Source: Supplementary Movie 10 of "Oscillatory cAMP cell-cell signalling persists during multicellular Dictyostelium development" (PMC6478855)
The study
Starving Dictyostelium discoideum amoebae gather by chemotaxis to the attractant cAMP and form multicellular structures. The authors express an Epac1-based FRET sensor to measure cAMP inside living cells at several developmental stages, in normal cells and in mutants.

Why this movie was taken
It shows the double mutant tgrB1-/tgrC1-, which lacks two cell contact molecules thought to act as a ligand-receptor pair in self recognition; it was suspected of altered cAMP signalling. The single greyscale panel is a FRET ratio image (465/525 nm emission) of cells in an aggregation stream. The ratio rises with cAMP; brighter presumably means a higher ratio, though the grey scale is not explained. Coloured dots and lines (red, green and cyan, the last presumably the paper's "blue" cell) mark three tracked cells and their paths. 10x magnification, one frame every 30 s, 134 min in total; no clock or scale bar is visible in the frames supplied.

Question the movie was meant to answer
How does the cAMP signal behave over space and time in a stream of this mutant, and in individual cells followed within it?

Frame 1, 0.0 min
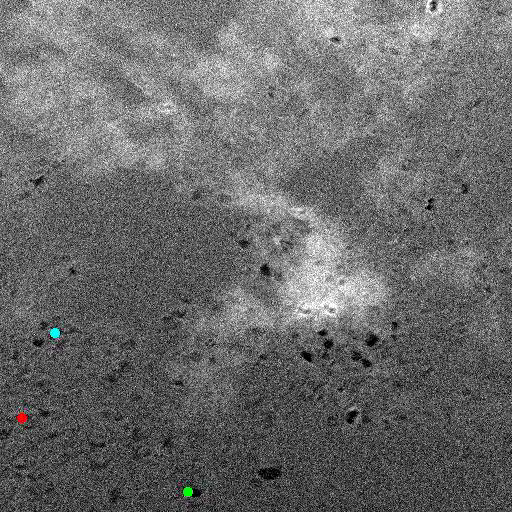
Starving Dictyostelium cells relay cAMP to one another. In wild type, extracellular cAMP binds the receptor cAR1, which activates adenylyl cyclase ACA; the cell makes and secretes more cAMP, then adapts, while phosphodiesterases clear the signal. Repeated every several minutes, this cycle sends waves outward through the population, and cells crawl up each passing wave toward its source, joining head to tail into streams. TgrB1 and TgrC1 bind each other across neighbouring cells and support kin recognition and adhesion. Because this mutant lacks both, the movie asks whether relay still works without that contact, or whether its timing changes. The Epac1 sensor reports cytosolic cAMP, not the secreted pool.

At this moment the ratio is uneven: a broad raised zone and a separate compact, brighter patch border low-ratio areas, so cAMP is probably high in some groups of cells and low in their neighbours. Small dark bodies just beyond the compact patch are probably individual cells or clumps with low cAMP, though weak sensor expression would look similar. The three tracked cells start in low-ratio surroundings, away from these patches. One frame cannot separate a travelling wave from a lasting difference between groups, or from uneven cell thickness or background; only repeated rise and fall would show relay.

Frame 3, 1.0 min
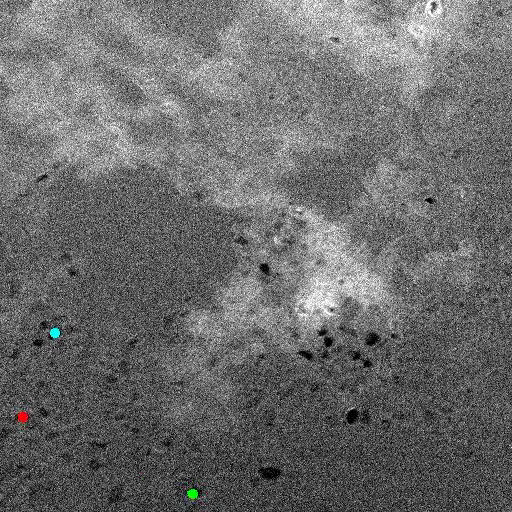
Neighbouring cells are changing their cAMP within a minute, which favours a moving relay signal over a fixed difference between groups. In the compact patch the ratio weakens and its edge beside the dark bodies retreats, so cells there are probably adapting while phosphodiesterase lowers their cAMP. Over the same frames the raised area on the patch's opposite flank grows stepwise into low-ratio ground, toward the side where the tracked cells lie, as cells there probably switch on ACA. The broad zone also redistributes, fading in its middle and extending at one end.

The dark bodies beside the patch barely move, so cells carrying their signal along cannot easily explain the shift. They also stay dark, which makes poor sensor expression or debris as likely as low cAMP. The green-tracked cell creeps a short way and the other two hardly move; all three still sit in low-ratio surroundings. A full rise and fall at one place is still needed to confirm relay.

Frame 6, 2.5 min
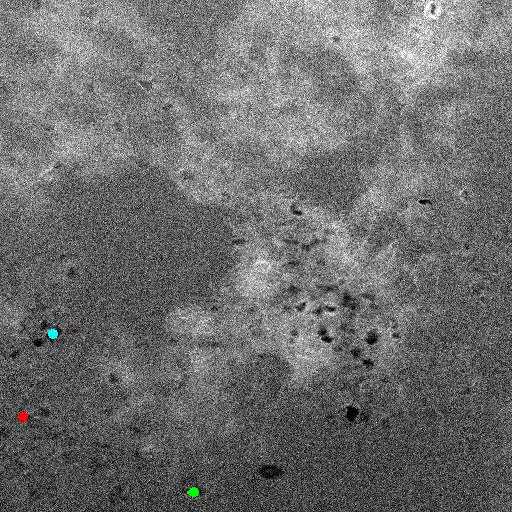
The mutant cells are passing on a cAMP rise while cells that rose earlier are already falling, as expected of relay followed by adaptation. The compact patch loses its bright core over 90 seconds, probably as ACA activity drops and phosphodiesterase clears cAMP. Meanwhile the ratio rises in cells among and beyond the dark bodies and, on the opposite flank, spreads in patches toward the red- and cyan-tracked cells. The retreat noted earlier beside the dark bodies has therefore reversed.

Some dark bodies vanish and others appear as the core dims, but the largest barely move or brighten, so they are probably not all the same thing. The smooth low-ratio areas bordering the patch keep nearly fixed edges while signal changes around them; they may be cell-free gaps, which would make relay follow the cell layer. The tracked cells hardly move, and the advancing rise has not clearly reached them. Spread without TgrB1 and TgrC1 suggests that relay does not strictly need this contact pair, but its period remains unknown.

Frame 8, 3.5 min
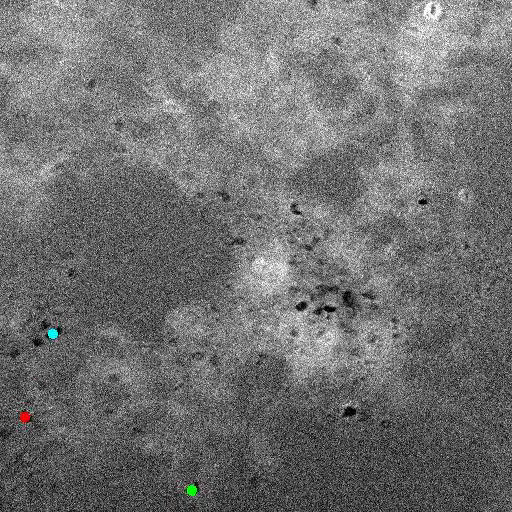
The cAMP rise is still spreading through the mutant cell layer, and it now takes in cells that were dark a minute ago. Several dark bodies on the outer side of the cluster fade stepwise into a growing raised zone without moving away. They are therefore probably living cells whose cAMP has risen, perhaps after cAR1 activated ACA, though cells leaving focus could look similar. This weakens my suggestion of debris or poor sensor expression for that subset. The bodies nearer the compact patch stay dark, and one darkens further, so their response is delayed, refractory or absent.

The compact patch does not keep falling as I implied: its core holds and looks slightly fuller, so adaptation there is incomplete or neighbouring cells are rising in turn. On the opposite flank the rise strengthens toward the red- and cyan-tracked cells, while dark bodies around the cyan cell stay low. The smooth low-ratio areas still keep their edges, consistent with cell-free gaps. The tracked cells barely move, so no chemotactic response is evident yet.

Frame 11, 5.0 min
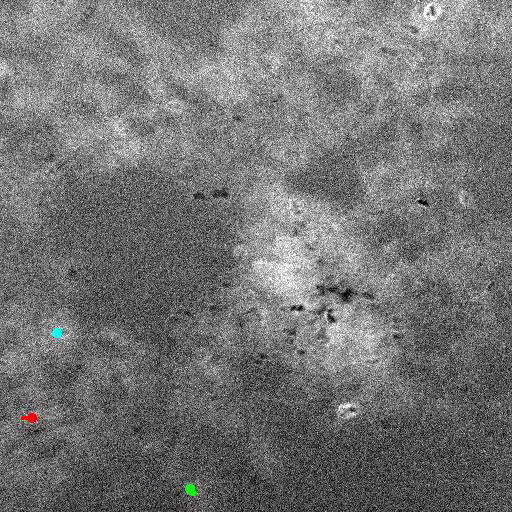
The mutant cells in the compact patch are raising cAMP again, so this site has now gone through a fall and a recovery, the strongest hint of repeated relay so far. Its core, dim at 2.5 min, enlarges steadily and spreads along the cell layer, absorbing several dark bodies on that side. Cells there have probably recovered from adaptation and reactivated ACA, although cells arriving or piling up could contribute. A single recovery does not give a reliable period.

On the flank facing the tracked cells, the raised ground beside the large low-ratio area dims, probably as phosphodiesterase outpaces synthesis. Beyond it the rise reaches the surroundings of all three tracked cells between about 3.5 and 5 min, most strongly around the cyan cell, where the dark bodies disappear between 4.0 and 4.5 min and a raised halo replaces them, and most weakly around the green cell. The red cell, and slightly the cyan one, now creep toward the cluster, possibly early chemotaxis; the green cell barely shifts.

One isolated dark body becomes a bright-rimmed ring within 30 seconds, which could be a focus or channel mismatch rather than cAMP.

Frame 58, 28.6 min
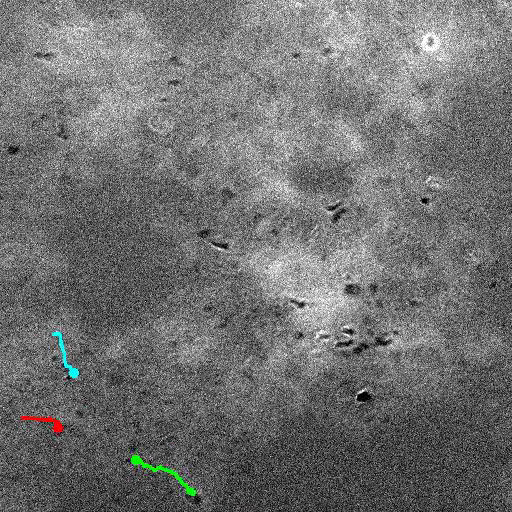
The mutant cells are relaying cAMP repeatedly, and the period can now be given: about 5 min. Around the cyan-tracked cell the ratio has risen and fallen five times, with highs near 6, 10, 16, 21 and 26.5 min, and the red cell's surroundings keep the same beat; around the green cell the swings are barely detectable. In the cluster's latest cycle most of it is low at 24 min. From 25 min the rise builds on its outer side and beside the small low-ratio gap, and by 27 min it joins into a band through the core. It then dims on the outer side while the core stays raised, consistent with adaptation and phosphodiesterase lagging there.

Many dark bodies fade as the ratio rises, and others reappear on the outer side as it falls. One large body switches from dark to bright-rimmed and back in step. My focus explanation for such rings is therefore weaker, and cells passing through the cAMP cycle more likely.

Since 5 min the three tracked cells have drawn closer to one another, the green one moving away from the cluster, so they are probably following a local signal rather than heading for the compact patch, as I suggested. Rhythmic relay persists without TgrB1 and TgrC1.

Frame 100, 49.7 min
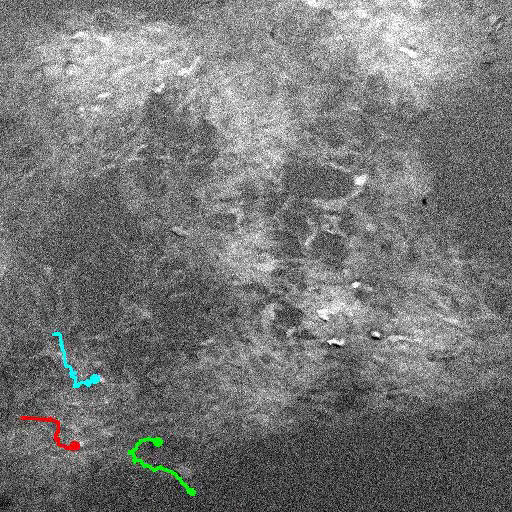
The mutant cells are still relaying cAMP about every 5 min, and the signal now resolves into directed waves. The ground around all three tracked cells stays low near 31 min, missing a beat that the cluster core keeps, and resumes from about 34 min as waves arrive across the layer from the cluster; cells there have probably been captured by the cluster's rhythm. In the latest cycle the rise begins on the cluster's outer side near 45 min and narrows into a band that moves inward. By 49.5 min it dims in the core while the outer side rises again. Individual bodies brighten in the same order, outer ones before inner ones, although their paired bright and dark edges partly reflect motion or channel offset. Most barely shift, so the wave is passed on, not carried.

Many cells look elongated and aligned, and fine strands border the low-ratio gaps. This detail appears within one frame near 31.5 min, so a change of focus reveals it, and when the cells polarised cannot be told. My suggestion that the tracked cells were not heading for the cluster no longer holds: all three, including the reversed green cell, have turned toward it. Since the waves travel toward them, they are probably climbing toward the wave source.

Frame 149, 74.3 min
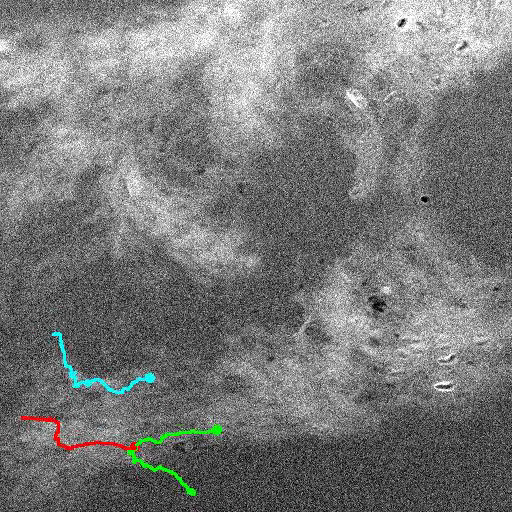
The mutant cells have condensed into streams while keeping a cAMP cycle of about 5 min. The former patchy layer is now broad bands around large areas that stay low through a full cycle, so these are probably cell-free ground left by cells drawn inward, supporting the gap reading.

In the latest cycle the cluster's inner edge fades while its outer side brightens, from 70 to 72 min. The rise then crosses back to the inner edge by 74 min. In the adjoining stream the wave passes the green cell first: its surroundings rise from 68 min, are high at 70–71.5 and have fallen by about 72.5. The red cell, farther from the cluster, has its high near 73. One dark body in the cluster pales and darkens again in step.

All three tracked cells have advanced along the stream, against the waves, strengthening the case for chemotaxis toward the source. The green cell advances while its surroundings rise and nearly stalls as they fall, as expected if cells climb only the rising front, although this is one cell in one cycle. Streaming and directed relay therefore persist without TgrB1 and TgrC1; comparing timing requires wild type.

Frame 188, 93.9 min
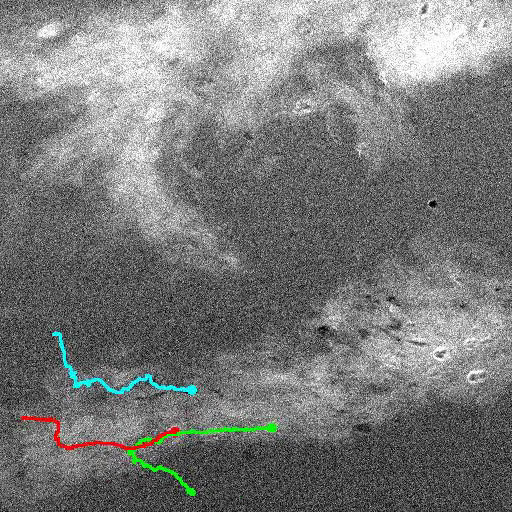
The mutant cells have added a faster mode to their relay. The main cycle still takes about 5 min, but a brief extra rise now splits many troughs into two dips about 1 to 1.5 min apart. Such split troughs were almost absent before 75 min; they appear in the tracked stream and cluster from about 80 min and in the opposite band from about 88. Each extra pulse travels along the stream beside the main wave and is missing from the cell-poor ground, so it is probably relayed by the cells and not lamp flicker. Some cells may be firing again before fully adapting, although 30 s sampling barely resolves the pulse and shape changes could contribute.

Within the cluster, the main rise shifts from the outer side to the inner edge by about 92 min. A trough follows: outer bodies darken near 91 min and core bodies near 93 min, largely in place, so the fall in cAMP also travels.

At the opposite border an aggregate has become much brighter, yet it still cycles about every 5 min, falling near 90 min and again near 94.5.

The streams tighten and cell-poor ground widens. All three tracked cells have advanced toward the wave source, and the red cell has joined the green cell's path. The green cell creeps forward without a clear stall, weakening my claim that cells climb only the rising front.

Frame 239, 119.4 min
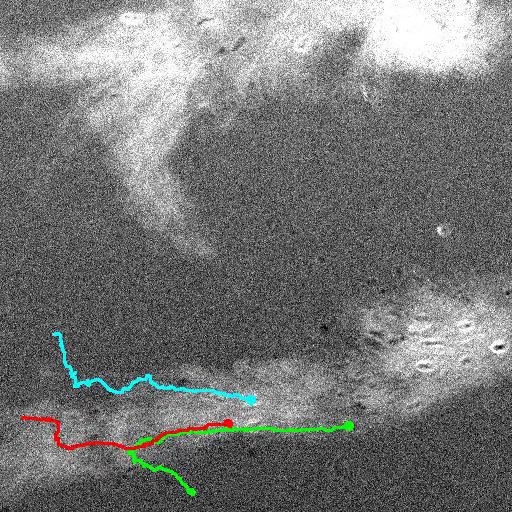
The mutant cells keep consolidating into fewer, tighter streams, and the fast mode has spread: split troughs now cross about half of the tracked stream and cluster and over a third of the opposite band. The main cycle still takes about 5 min. Bodies at the cluster's inner edge are dark at 114.4 min, pale by 115.4 and darken again by 118.9. Between these, the trough crosses from outer bodies (116.4) to the core (about 117.4) and then the inner edge, while the bodies themselves only creep the opposite way. At 118.9 min the core is dark again too, and narrow dark, raised and dark bands stand side by side across the cluster, as expected if a short pulse has split the trough. By 119.4 min the core has recovered, probably because the next cAR1-triggered ACA burst has begun.

The side strand beside the bright aggregate has almost disappeared, the band from the tracked cells to the cluster has narrowed, and cell-poor ground has widened, as expected when stragglers are drawn in. All three tracked cells have advanced toward the wave source, the red one still along the green cell's path.

The aggregate is brighter still and goes on cycling, lowest near 116.5 min and highest near 119; display saturation at its peaks hides the full swing. Late streaming, like early relay, proceeds without TgrB1 and TgrC1.

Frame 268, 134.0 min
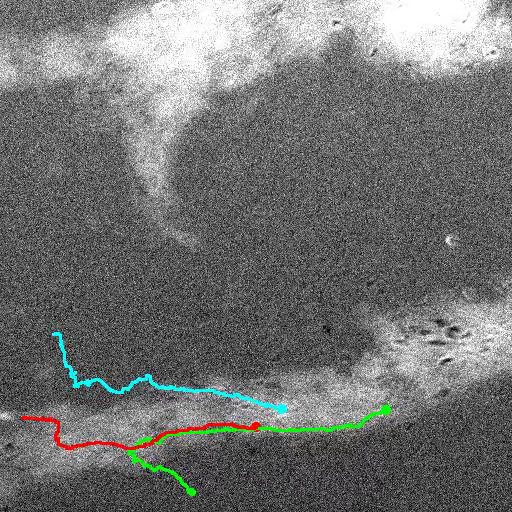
The mutant cells end the movie relaying cAMP in two tempos: a main wave about every 5 min and short extra pulses that split most troughs, now over more than half of the stream, the cluster and the upper band. Core bodies are dark at 129.0 min, blend into a bright core by 130.5–131.0, and are dark again by 133.5. The fall again starts with outer bodies near 132.0, and as the core falls the raised ratio shifts into the stream holding the tracked cells, so cells there are probably being triggered in turn. Around the cyan cell the ratio dips twice about a minute apart, between 131 and 132.5.

The tapering strand below the upper band relays too: raised ratio moves from its base toward its tip by 132.5, and by 133.5 the base rises anew after a split trough. Its shortening tip is probably cells climbing these waves. The upper band therefore probably contains a second signalling source.

All three tracked cells have advanced. The green cell nearly stalls until 130.5, then moves mainly between 131.0 and 133.5 as the rise passes, but over earlier cycles its speed follows the rise too loosely to confirm the rising-front idea. Relay and streaming thus outlast the loss of TgrB1 and TgrC1, but the rhythm has not stayed the same; whether wild type changes likewise cannot be judged here.

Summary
Starving Dictyostelium cells relay cAMP: in wild type, cAR1 senses it, ACA makes more, and adaptation and phosphodiesterase end each pulse. Cells lacking TgrB1 and TgrC1 still show this rhythm. Between 0 and 5 min the sensor ratio falls in the compact patch while neighbouring cells rise, and then the patch recovers. A main cycle of about 5 min continues to 134 min.

The ground around all three tracked cells misses a beat near 31 min, then follows waves arriving from the cluster. The cluster's outer cells rise or fall before its inner ones, although bodies barely move, so the signal is relayed and not carried. The layer condenses into streams by 74 min; in the kymograph the stream's edge withdraws between roughly 40 and 70 min, then steadies. The tracked cells wander early, but all head toward the wave source by 49.7 min and advance far along a tight stream, probably by chemotaxis.

From about 80 min in the tracked stream, and about 88 min in the upper band, the rhythm changes: brief extra pulses split the troughs into dips 1–1.5 min apart.

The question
The movie answers most of this. In space, the signal travels as repeated waves along the mutant stream toward the tracked cells, which move against it. In time, it cycles about every 5 min, then gains a faster mode fairly abruptly. Split troughs are almost absent between 30 and 75 min, cover about a quarter of the active area soon after onset, and more than half by the end. They travel with the main wave and spare the cell-poor ground, which argues against lamp flicker. The paired dark stripes in the late kymograph are these pulses.

Individual cells are less clear, because dots hide the tracked cells' own ratio. Their surroundings cycle about every 5 min and show double dips around the red and cyan cells from about 110 min. Without a matched wild type, altered period, amplitude or duration cannot be assessed. In other work TgrC1 expression begins only at the mound stage [PMC4404348], so early relay without it is not surprising.

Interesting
First, the fast mode is added to the slow one and does not replace it. Cells may fire again before fully adapting, or two rhythms may overlap. It may not be special to the mutant: normal cells shorten from about 5.6 to 2.5 min in loose mounds [PMC6345914], and a companion movie, whose strain its legend does not name, goes from about 5 to about 2.5 min as mounds form. I am fairly sure of the change, unsure of its cause. Imaging every 5–10 s in mutant, wild type and rescued cells at matched stages would test it.

Second, individual bodies turn darker than the cell-free ground, then blend in or brighten. The ground is therefore probably a neutral background, not low cAMP, and these bodies may be strong sensor expressers whose true swing the surrounding haze masks. Moderate confidence, since focus (it shifts at 31.5 min) and channel offset contribute. Confocal imaging with a cAMP-insensitive sensor would test this.

Third, the upper aggregate also oscillates while it brightens, more slowly than the cluster between 40 and 98 min (about 5.3 against 5.0 min), and the strand beneath it carries waves from base to tip. Two sources therefore probably pace the field. Moderate confidence; saturation hides part of the late swing. Ablating one source and watching whether the other takes over its territory would test this.

